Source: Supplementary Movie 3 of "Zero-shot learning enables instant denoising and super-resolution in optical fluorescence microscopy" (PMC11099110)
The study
The authors develop ZS-DeconvNet, a neural network trained on the noisy images themselves, without ground-truth images, and apply it to several kinds of microscope and specimen, including light-sensitive living cells filmed for a long time at low light.

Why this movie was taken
It is the second of two recordings of a living cell after it was dropped onto a coverslip. The movie's title card says U2OS; the paper's text and tables say COS-7, so the cell line is unsure. Cyan is F-actin (Lifeact-mEmerald); yellow to orange is myosin-IIA (mCherry-tagged in the text, Halo-JF549 in the supplementary table). It was filmed by TIRF microscopy, which shows only the part of the cell close to the coverslip. The last frame is one two-colour panel, processed with ZS-DeconvNet. The file opens with a title card. There are 825 time points, 5 s apart, and the printed clock ends at 68.75 min. Scale bar 5 µm.

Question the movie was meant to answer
How do F-actin, myosin-II and the cell's shape and position change over time after the cell is placed on the coverslip?

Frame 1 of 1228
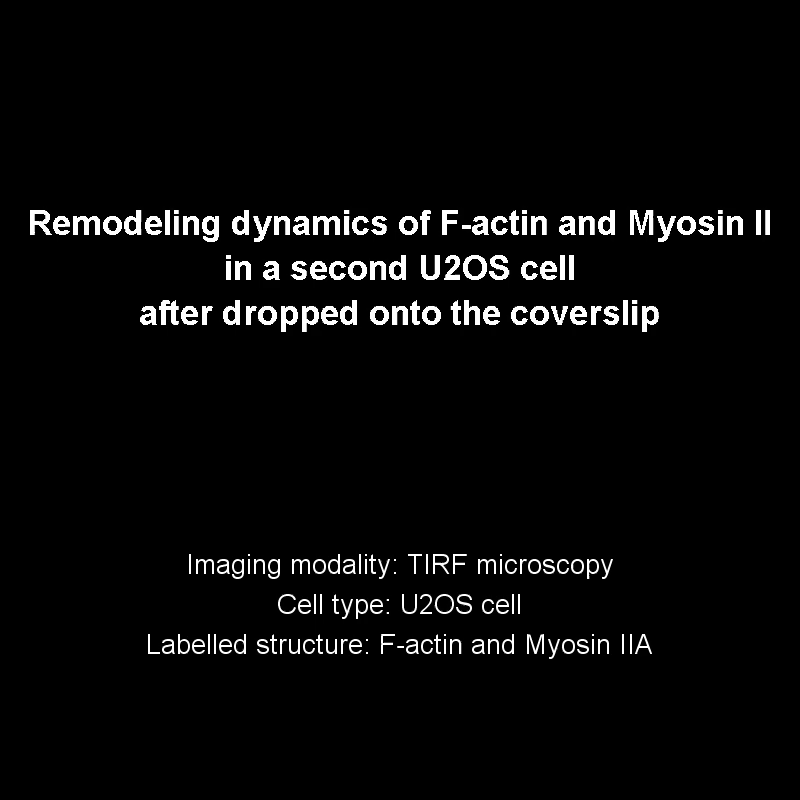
An adherent cell that lands on glass has to turn a rounded, suspended body into a flat, anchored one, and its actomyosin cortex does most of that work. In spreading cells generally, integrins bind the surface, and Arp2/3 and formins polymerise actin against the membrane, pushing out lamellipodia and filopodia. Behind that edge, myosin-IIA assembles into bipolar filaments that pull on antiparallel actin, driving retrograde flow and gathering filaments into arcs and stress fibres that load the adhesions. The balance between protrusion and contraction sets how far the cell spreads, whether it stays symmetrical and whether it polarises and moves off.

Here Lifeact-mEmerald reports F-actin and tagged myosin-IIA reports where contractile filaments sit. TIRF excites only roughly the lowest 100–200 nm, so a gain in signal can mean assembly, or simply that the cortex has come closer to the glass. The recording asks how both networks, and the cell's shape and position, change over about 69 minutes.

This frame is only the title card, so the cell's present state is unknown: it shows neither how far attachment has gone nor whether myosin is already organised. The card names U2OS, while the paper's text says COS-7, so I will not lean on line-specific behaviour.

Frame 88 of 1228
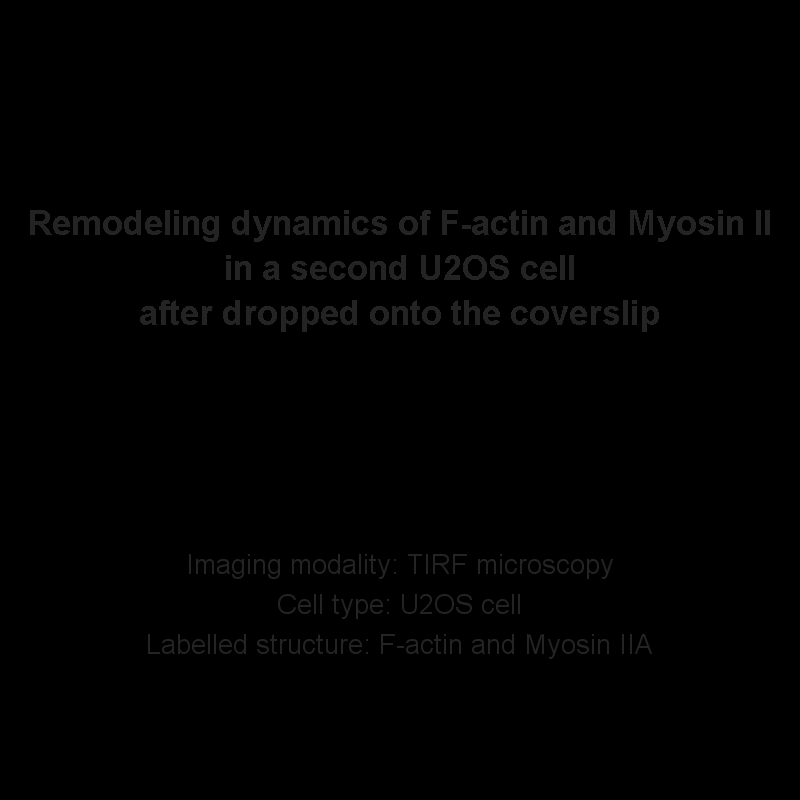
The cell has still not been shown: the title card is only fading out, so this interval carries no information about F-actin, myosin-IIA or the cell's shape, and no biological time has passed on the movie's clock. The dimming is an edit and says nothing about fluorophore or cell behaviour.

The first image of the cell will matter because the delay between landing and the start of filming is not given. If myosin-IIA is sparse behind a broad, smooth F-actin rim, the cell is probably still in early, protrusion-led spreading. If myosin-IIA already lies in ordered stacks along arcs or stress fibres, contraction has probably begun to load the adhesions, and the clock's zero would fall well after first contact.

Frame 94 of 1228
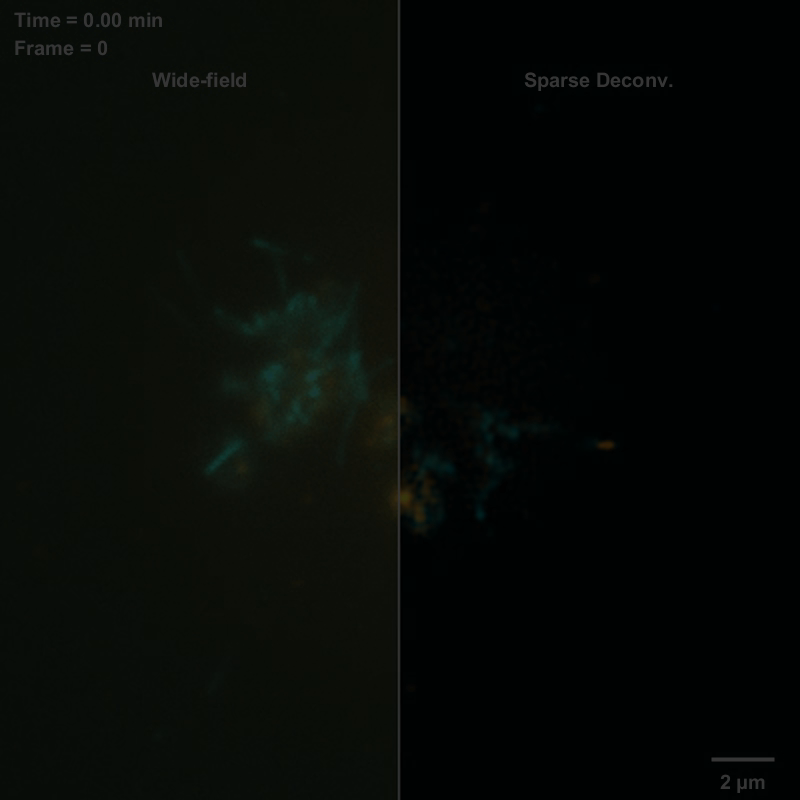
The cell has only just begun to hold the glass: at 0 min its cortex touches down in small, separate patches, so neither of my two predicted states fits, and this is probably earlier than lamellipodial spreading. F-actin forms an irregular cluster about 5 µm across, with thin, straight bundles projecting 1–2 µm or more. These look like filopodia or retraction fibres, which in other spreading cells often make the first contacts, though one still image cannot show whether they are growing. No continuous F-actin rim, arc or stress fibre is visible.

Myosin-IIA sits in a few clumps beside and between the F-actin patches, not in ordered stacks, so it is probably still cortical and not yet pulling on mature adhesions. The faint haze around the contacts suggests a rounded body hanging above them. The two halves are processed differently, so their brightness cannot be compared to judge polarity.

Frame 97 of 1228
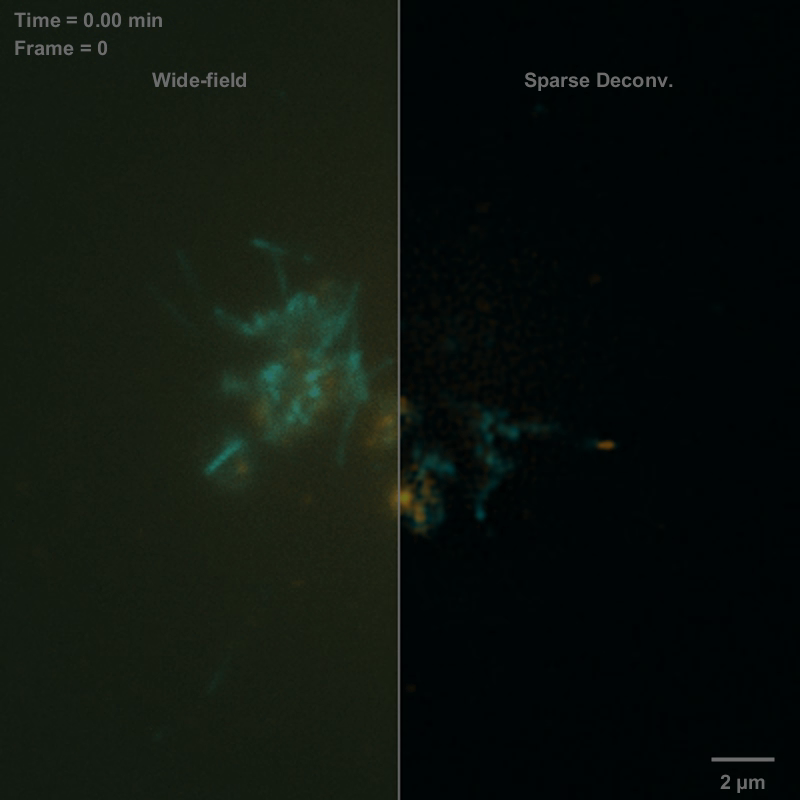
The cell has not moved on: the clock still reads 0 min and the F-actin and myosin-IIA patches keep their places, so the brightening is the movie fading in, not actin assembly or the cortex settling closer to the glass.

The clearer view corrects my earlier size: counting F-actin contacts in both halves, the footprint is about 11 µm across, and 5 µm describes only one cluster. Contact is still patchy, with gaps between the actin foci. The largest myosin-IIA clump, roughly 2 µm wide, has F-actin along its border. That could be a contractile patch of cortex or a bleb pressed onto the glass, since rounded cells often bleb while attaching; only its later behaviour can separate these. Faint F-actin rods several micrometres from the main cluster may be distal filopodia or retraction fibres, or material left on the glass.

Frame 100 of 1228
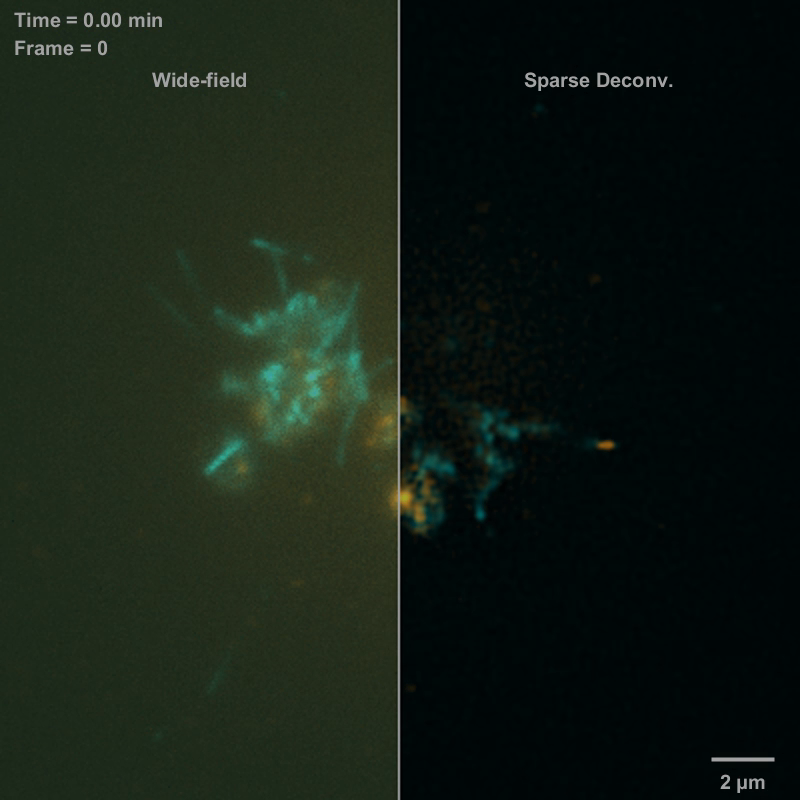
The cell is unchanged: the clock still reads 0 min and every F-actin and myosin-IIA patch keeps its place, so the further brightening is more of the fade-in and says nothing about assembly or attachment.

The clearer image does sharpen the starting state. The main F-actin cluster is a set of separate foci with diffuse signal between them, which fits a cortex touching the glass at points and hanging just above it elsewhere. The large myosin-IIA clump is granular, with F-actin along its outer border, but the deconvolution can itself break a smooth signal into grains, so I would not read these as individual filament stacks. A compact myosin-IIA spot lies beyond the end of a thin F-actin process, about 1.5 µm away. Myosin-IIA is usually sparse in filopodia, so this is possibly a retraction-fibre remnant or a detached fragment; whether it moves with the cell should help decide.

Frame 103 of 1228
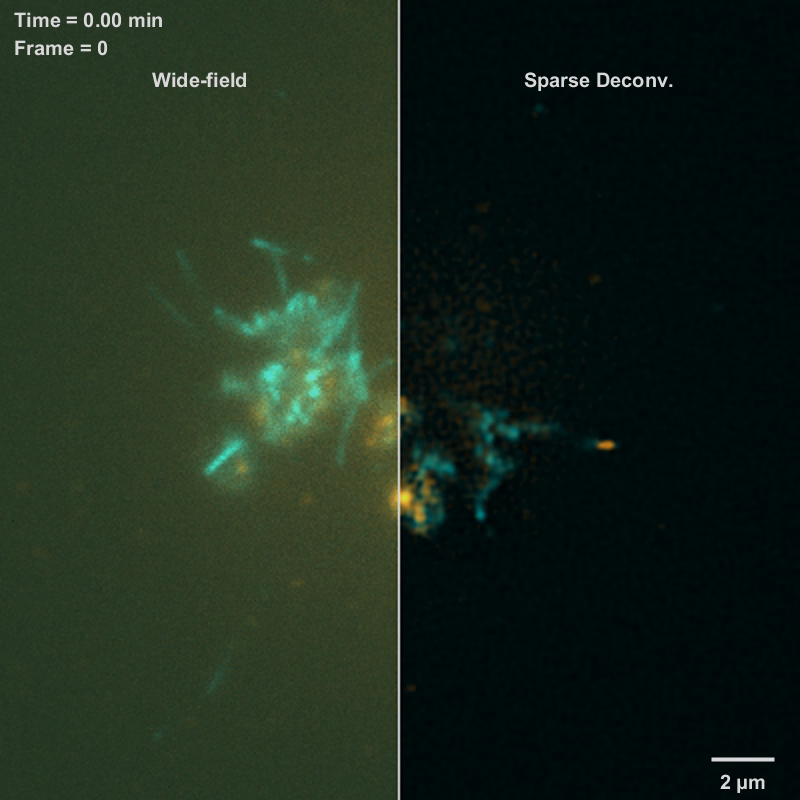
The cell is still at its starting state: the clock reads 0 min and no F-actin or myosin-IIA structure has shifted, grown or disappeared. The extra brightness is more of the fade-in, so it reports neither actin assembly nor closer contact with the glass.

One detail changes my reading of the isolated myosin-IIA spot. Faint F-actin fills part of the gap between it and the nearest process, so the spot probably lies at or near the end of a thin extension still joined to the cell, which makes a detached fragment less likely. It could be myosin in a small swelling on a retraction fibre or at a filopodial tip, and only movement can decide. If the extension is under tension, the spot should be drawn toward the cell body once the clock runs.

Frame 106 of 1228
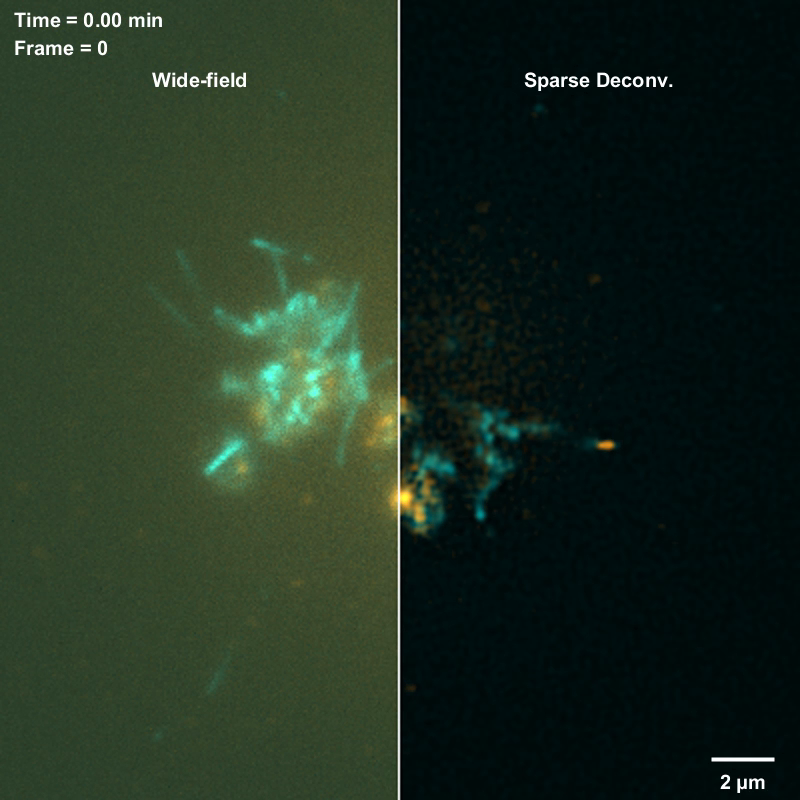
The cell is still at its starting state: the clock reads 0 min, and every F-actin and myosin-IIA structure keeps its place and shape. The slight further brightening belongs to the fade-in, so it says nothing about assembly, contraction or attachment, and the isolated myosin-IIA spot remains untested.

One contact is worth following once time runs. At the edge of the main F-actin cluster, a straight F-actin rod about 1.5 µm long borders a rounded, hazy patch of similar width that holds a small myosin-IIA focus. This could be a small bleb or cortical bulge touching the glass, with a filopodium or retraction fibre lying against it. A bleb would probably swell or shrink within a minute or two, as blebs do in other cells, whereas an anchored contact should persist and perhaps gain F-actin.

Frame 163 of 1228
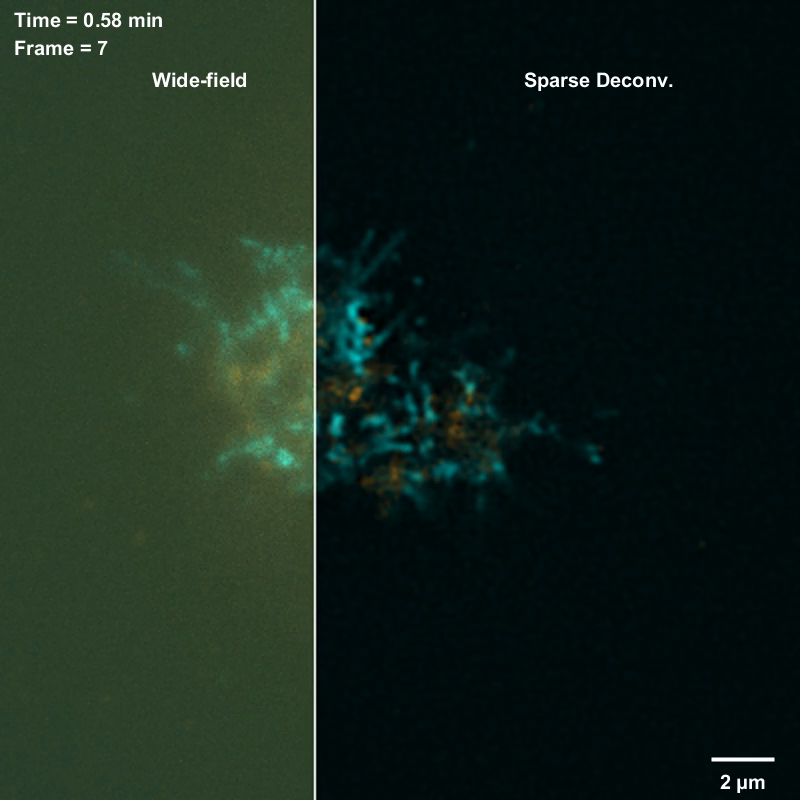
The cell is probing the glass with contacts that last only seconds: over 35 s the underside rearranges more than the footprint widens. The large myosin-IIA clump faded within about 10 s. A myosin-rich patch bordered by F-actin, faint on the opposite flank at 0.17 min and brightest at 0.25 min, shrank to a rounded remnant by 0.42 min and then dispersed. A third patch built up close to the first one's place at 0.42–0.50 min and was almost gone by 0.58 min. This turnover fits my bleb reading, since blebs rebuild an actin cortex that myosin is thought to contract. In other cells that retraction takes 1–2 min (PMC4632591), so cortex rocking in and out of the evanescent field probably contributes.

The hazy patch beside the rod became a small F-actin web, with the rod along its edge reaching farther out, then was lost by 0.58 min, so it was not a lasting anchor. The isolated extension persists, but its myosin-IIA spot faded and its tip shifted inward by only about 0.4 µm, so it is probably anchored.

Short F-actin foci and spikes now fill the middle, partly because the moving divider exposes them in the deconvolved half. No continuous lamellipodium or stress fibre has formed.

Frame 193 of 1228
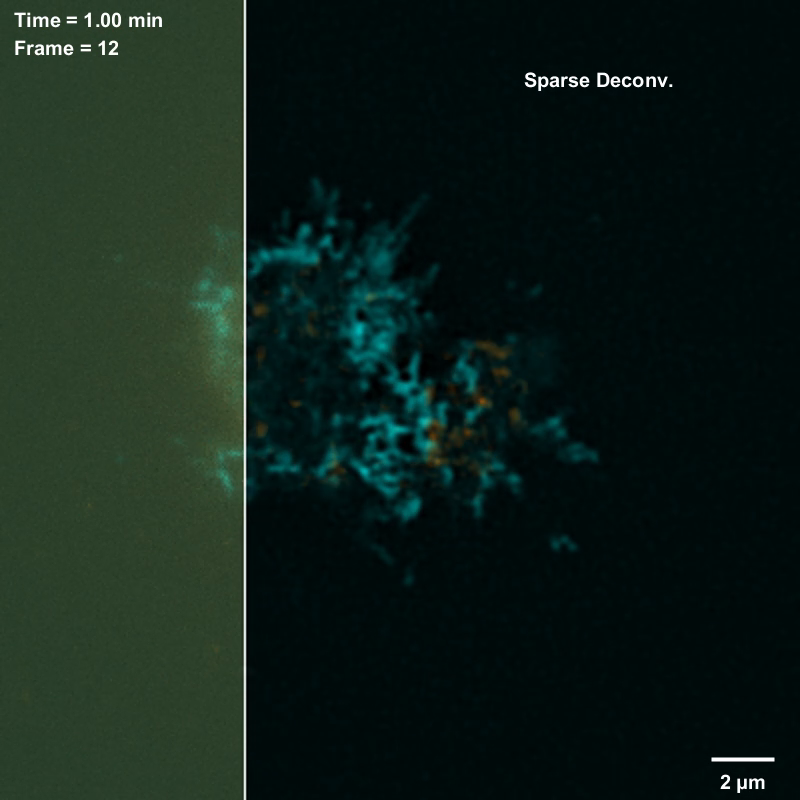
The cell is shifting from scattered touch points to a more connected actin web on the glass, and its margin is starting to spread in places. By 0.92–1.00 min many short F-actin rods and foci have given way to a mesh with small rounded gaps, possibly branched assembly between neighbouring contacts or more cortex settling into the TIRF field. After 0.67 min one edge put out spots and spikes that reached roughly 1.3 µm farther, while the denser margin behind them advanced only about 0.6 µm and held a short F-actin band by 1.00 min. That fits local protrusion led by spikes, although the rim is still incomplete.

The central myosin-IIA patches thinned within about 15 s, while myosin on the flank near the anchored extension kept rearranging without leaving. By 1.00 min some lies in a short curved row, with faint F-actin haze beyond it, perhaps the base of a bulge. The extension's tip held its position as its myosin spot briefly returned at 0.67 min, supporting anchorage. No stress fibres have formed.

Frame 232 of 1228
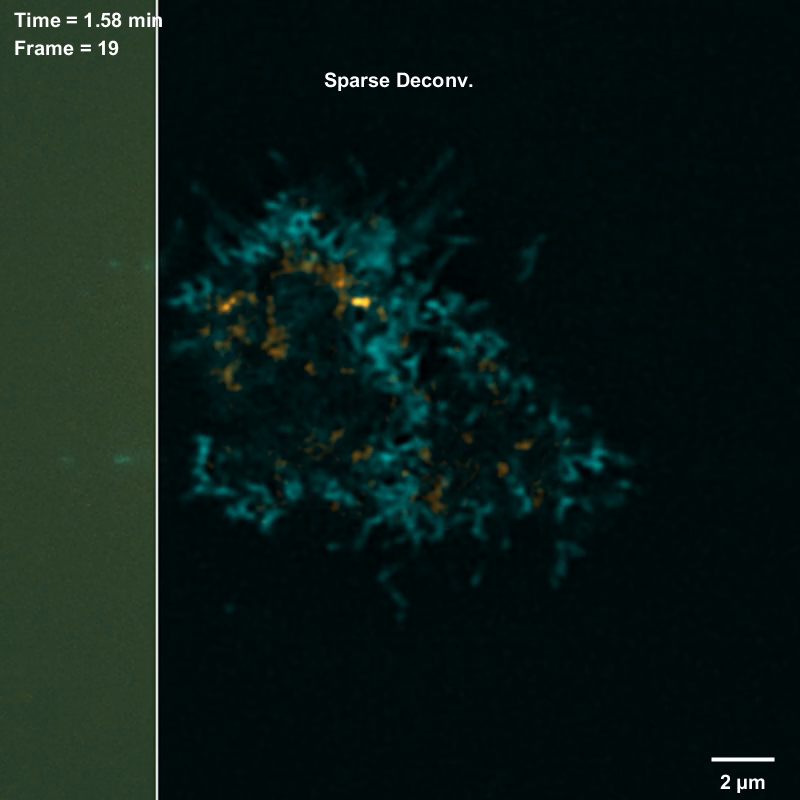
The cell is now separating protrusion from contraction: F-actin is pushing the margin outward while myosin-IIA gathers just behind it. The short F-actin band seen at 1.00 min loosened into a spiky mesh roughly 1 µm farther out by 1.58 min. On the flank with the curved myosin-IIA row, that row dispersed by about 1.25 min and an F-actin edge filled the bay beyond it. This fits a bulge gaining a cortex, or new protrusion, and the footprint is now about 15 µm across, with a ragged F-actin border around a dimmer centre.

From 1.25 min, myosin-IIA built up steadily as an arc behind the advancing mesh, and one compact cluster kept its place while brightening. F-actin there did not brighten in parallel, so recruitment or filament assembly is likelier than the cortex merely settling closer. This is probably the start of a contractile zone, unlike the earlier flashes, though no stress fibres or clear inward flow are visible. The newly revealed myosin-IIA next to the divider cannot be timed.

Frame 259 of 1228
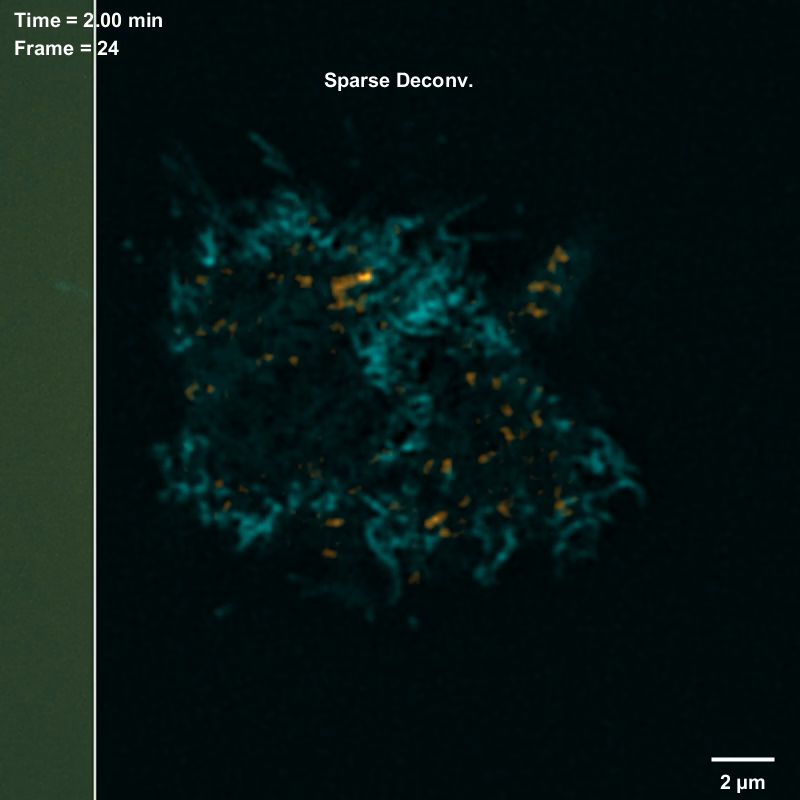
The cell's contractile zone is still unstable: most of the myosin-IIA behind the advancing mesh has come apart instead of maturing into an arc. The group on one side faded between 1.75 and 1.92 min, leaving scattered small foci. Only the cluster beside the dense F-actin persisted, changing shape and shifting by about 0.5 µm, so my "start of a contractile zone" was premature except perhaps there. Disassembly or the cortex lifting out of the TIRF field could explain the loss.

F-actin next to that cluster became a denser, swirled mesh, while the opposite margin gained curved bundles and crept out by up to about 1 µm in places. Elsewhere the footprint barely widened.

On the flank near the mesh, a new patch touched down beyond the F-actin border: one weak myosin-IIA focus at 1.92 min, then a row about 2 µm long in faint F-actin haze at 2.00 min. This is probably a bleb or bulge whose myosin-rich cortex has met the glass. If it is a bleb, it should retract or fill with F-actin soon.

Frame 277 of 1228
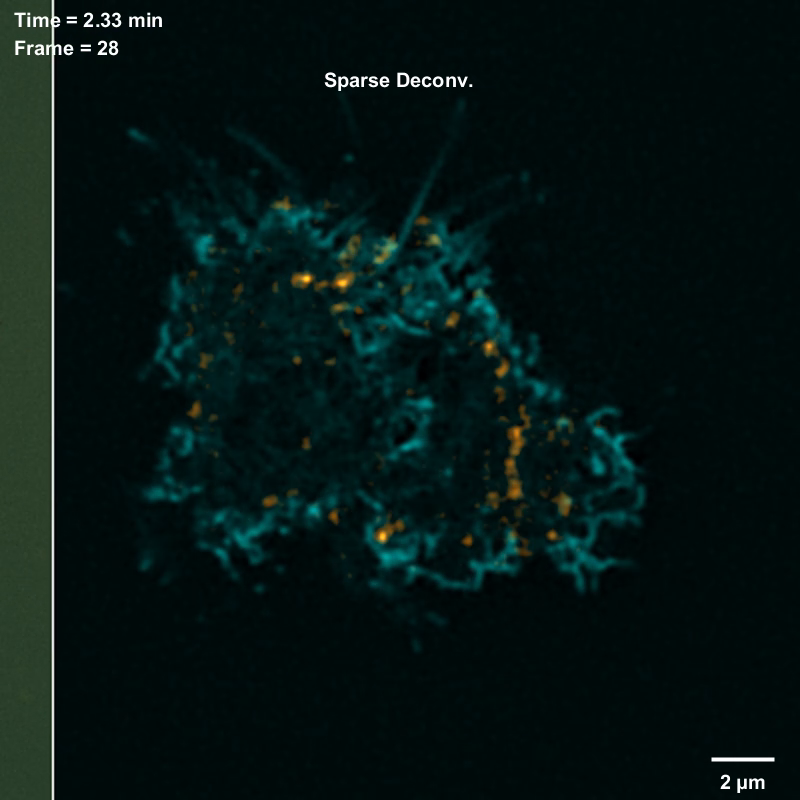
The cell is reorganising myosin-IIA into a line behind its broadest protruding flank, while its outline barely widens. Foci that lay scattered there at 2.00 min drew into loose columns by 2.25 min and formed a beaded row about 6 µm long by 2.33 min, some 4 µm behind the F-actin tip. The tip held its place, so this is probably filament assembly or alignment where lamella will form, although a cortical fold reaching the glass could look similar. Given the earlier collapse, persistence is the test. The older cluster beside dense F-actin stretched into two linked foci about 1.3 µm apart, and the F-actin swirl next to it loosened.

The outlying myosin-IIA row vanished between 2.08 and 2.17 min without F-actin filling its place, which argues against a lasting contact. Bleb retraction takes 1–2 min in other cells (PMC4632591), so lift-off from the glass probably contributes.

Nearby, a straight F-actin spike about 5 µm long was seen at 2.08 min and swung roughly 30° about its base by 2.25 min, with little change in length. Filopodia of other cells also sweep about their bases (PMC8960877), so this is probably a free filopodium searching rather than growing or anchored.

